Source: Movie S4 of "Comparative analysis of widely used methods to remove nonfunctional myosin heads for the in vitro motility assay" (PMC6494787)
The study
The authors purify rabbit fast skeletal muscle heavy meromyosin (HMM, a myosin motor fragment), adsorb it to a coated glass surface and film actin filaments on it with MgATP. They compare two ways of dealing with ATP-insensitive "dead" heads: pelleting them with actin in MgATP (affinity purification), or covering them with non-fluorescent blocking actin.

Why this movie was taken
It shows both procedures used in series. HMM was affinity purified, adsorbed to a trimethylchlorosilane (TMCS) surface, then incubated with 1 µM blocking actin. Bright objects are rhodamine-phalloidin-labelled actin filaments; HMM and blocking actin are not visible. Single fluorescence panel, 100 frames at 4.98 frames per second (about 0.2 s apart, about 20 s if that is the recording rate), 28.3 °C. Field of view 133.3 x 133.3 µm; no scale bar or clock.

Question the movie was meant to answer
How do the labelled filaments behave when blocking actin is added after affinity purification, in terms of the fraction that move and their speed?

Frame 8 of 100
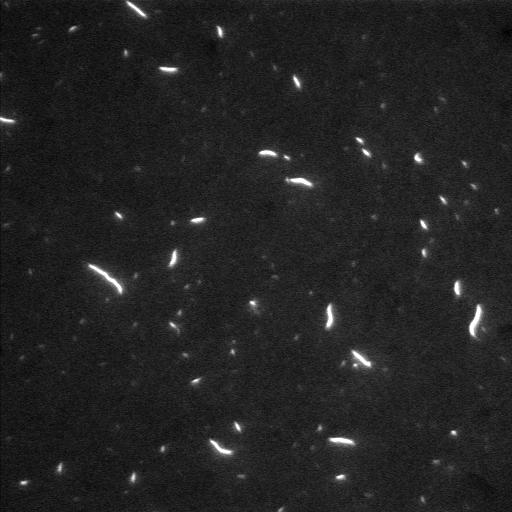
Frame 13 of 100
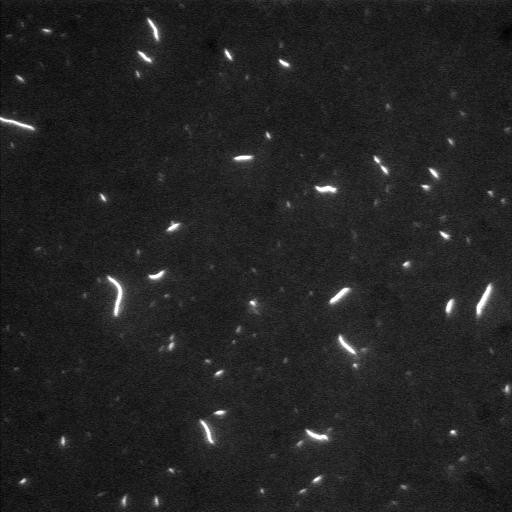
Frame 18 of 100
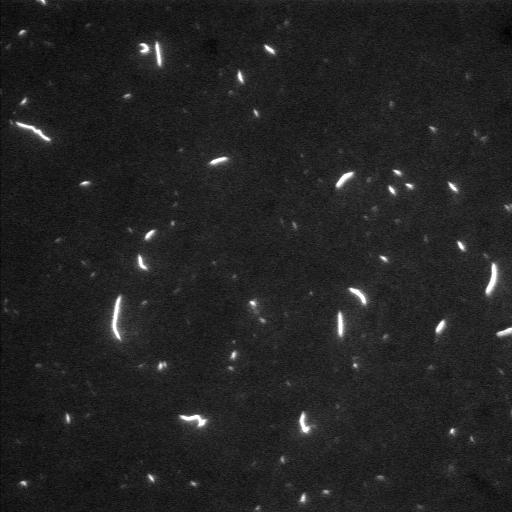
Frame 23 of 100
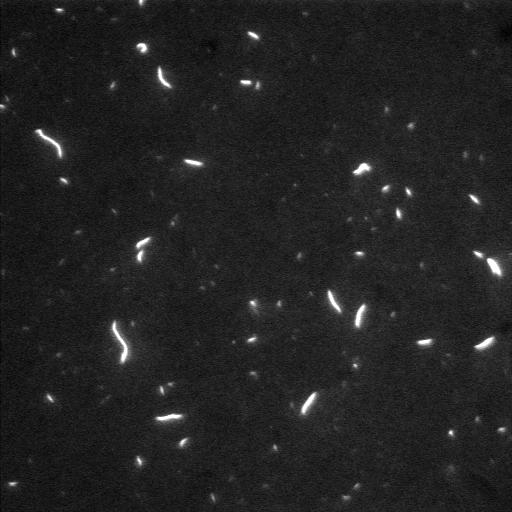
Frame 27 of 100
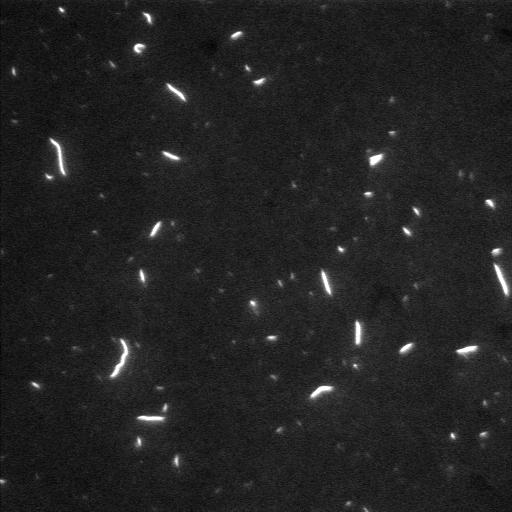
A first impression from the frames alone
Two very short filaments are pinned at one point for seconds, swivel, then leave at full speed. Both filaments are about 2 µm long. They glide in normally, stop within about 0.2 s, swivel about one point for about 2.8 s and 5.4 s, then slide away at nearly 6 µm/s. Swivelling implies a single pivot, and the abrupt return to full speed implies the other heads were never lost. Known: a rigor-like head resists motion. Inference: after purification and blocking, isolated reversible attachments remain, and they become visible only where few active heads oppose them. The movie does not show whether the pivot is a dead head, unlabelled blocking actin or a surface defect.

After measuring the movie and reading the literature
Gliding actin filaments briefly snag by their front
In one motility movie, two roughly 2-µm actin filaments stop for about 2.8 and 5.4 seconds, swing about a point near their front end and glide off again, which looks like ordinary short-lived snagging because a longer filament in the same movie does it too and surfaces with neither clean-up step show more of it.

What is untested comes first: nothing in these movies identifies the pin. MgATP is not varied and blocking actin is not visible beside the tracked filaments, so cause is inference throughout.

The two events are real. At the lower left, a filament about 2 µm long glides in at 5.6 µm/s, is held for 2.8 s (frames 6-20) and regains 5.6 µm/s. At the top, a similar one is held for about 5.4 s (frames 24-52) and also leaves at 5.6 µm/s. No frames repeat, neighbours keep moving, and nothing visible marks the sites.

I searched for the point on each filament that moved least. For A it lies 0.65 µm from the centroid with 0.09 µm scatter (0.20 µm after shuffling orientations); for B, 0.52 µm and a looser 0.24 µm, still better than all 200 shuffles. In 2 of 2, the fixed point is on the leading side at entry and exit. A wags over 67 degrees; B swings roughly 310 degrees and then back. This is the geometry of a gliding filament snagged near its front.

A longer filament, 5-6 µm, also curls and rotates in place in the same movie for 3-4 s and leaves. Its fixed end could not be resolved. It contradicts the claim that pins appear only in very short filaments. A weaker length bias is undecided: strict counts favour short filaments in S4 (2 in 337 filament-seconds against 0 in 474, or 1 with the curled one) and S1 (36/1052 against 5/336), but not in S5, S2 or S3.

Arrests occur in all four other motility movies tracked. Strict totals are 41/1388 (S1) and 30/1531 (S5) without purification or blocking, against 2/1216 (S2, purified), 1/696 (S3, blocked) and 2/811 (S4, both). This fits removal or covering of dead heads, but rests on one movie per condition with differing crowding. A short filament in S2, with no blocking actin, stops for about 2.6 s and resumes, although at the image edge and without visible swivelling; blocking actin is therefore probably not required, but may be the pin here.

The source paper plots the non-motile residue (about 8%, Fig. 4a) and calls dead heads obstacles, but describes no pauses in the parts I could open; supplementary figure images were unavailable. Elsewhere, trace non-motile myosin makes actin pause and restart (PMC5524339), and simulated pinned filaments fluctuate, rotate or beat (PMC12056559). What is left as new is small: reversible pins still occur after both clean-up steps, so a motile-fraction count depends slightly on when a filament is watched.

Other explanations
Unlabelled blocking actin as the pin: about 15-20%. For: 1 µM blocking actin forms a dense network in S9. Against as a necessary cause: S2 has none, yet a short filament at (5,338) arrives, sits for about 2.6 s (frames 20-32) and leaves, and another is held at (352,193), frames 8-36. The first is at the image edge with another filament beside it in frames 19-22 and does not visibly swivel; the second failed the strict test. It may still be the pin in S4.
Surface defect or debris: about 10%. No visible object, few later crossings; an invisible defect is not excluded.
HMM adsorbed by its heads, tail braking actin (paper's Fig. 8 model): about 15%. Against: arrests are rarer in purified S2 and S4 than in S1. For: S5, whose legend says MgATP was present in the HMM incubation, has many (30/1531), but S5 also keeps its dead heads.
Lost motor contact with diffusion on one tether: about 5-10%, possible for A, unlikely for C, which is bent into a rotating arc.
Imaging or tracking artefact for A and B: <2%.

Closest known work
PMC5524339 (opened, passages), nearest: trace non-motile G680V myosin (0.01%) on an HMM surface makes actin move intermittently, with long pauses and moving phases at fairly constant speed. Same: seconds-scale stop-and-go from rare strong binders. Differs: binders added on purpose; no pivot geometry in the passages read.
PMC12056559 (opened, passages): simulated actin pinned at one end on motors, including 1 µm filaments, fluctuates, rotates or beats; long ones spiral; cites experimental beating (Bourdieu et al. 1995, not opened). Same: A's wag, B's swing and reversal, C's curl. Differs: permanent pin, simulation.
PMC9719553 (abstract only): leading-tip pinning of gliding microtubules. Same geometry, other filament and motor.
PMC6494787 (source, opened): motile fraction and speed only.
Left as new: only that such reversible pins still occur (A, B, C in one movie) after purification and blocking in series.

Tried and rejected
Swivel about the filament middle: rejected for A and B. 'Only very short filaments': rejected by C, though a weak length bias is not. Repeat trapping at A or B: not seen, few later passages. Blocking actin as a necessary cause: S2 argues against it. Which end of C is fixed: tried, not resolvable. First angle-unwrapping script crashed and was redone. The looser filter missed B, the strict one missed C. Frames 86-91 slow-down dropped: image edge. Hold-time distributions not compared: 1-3 events each in S2-S4. Intensity classes are not calibrated to length across movies.

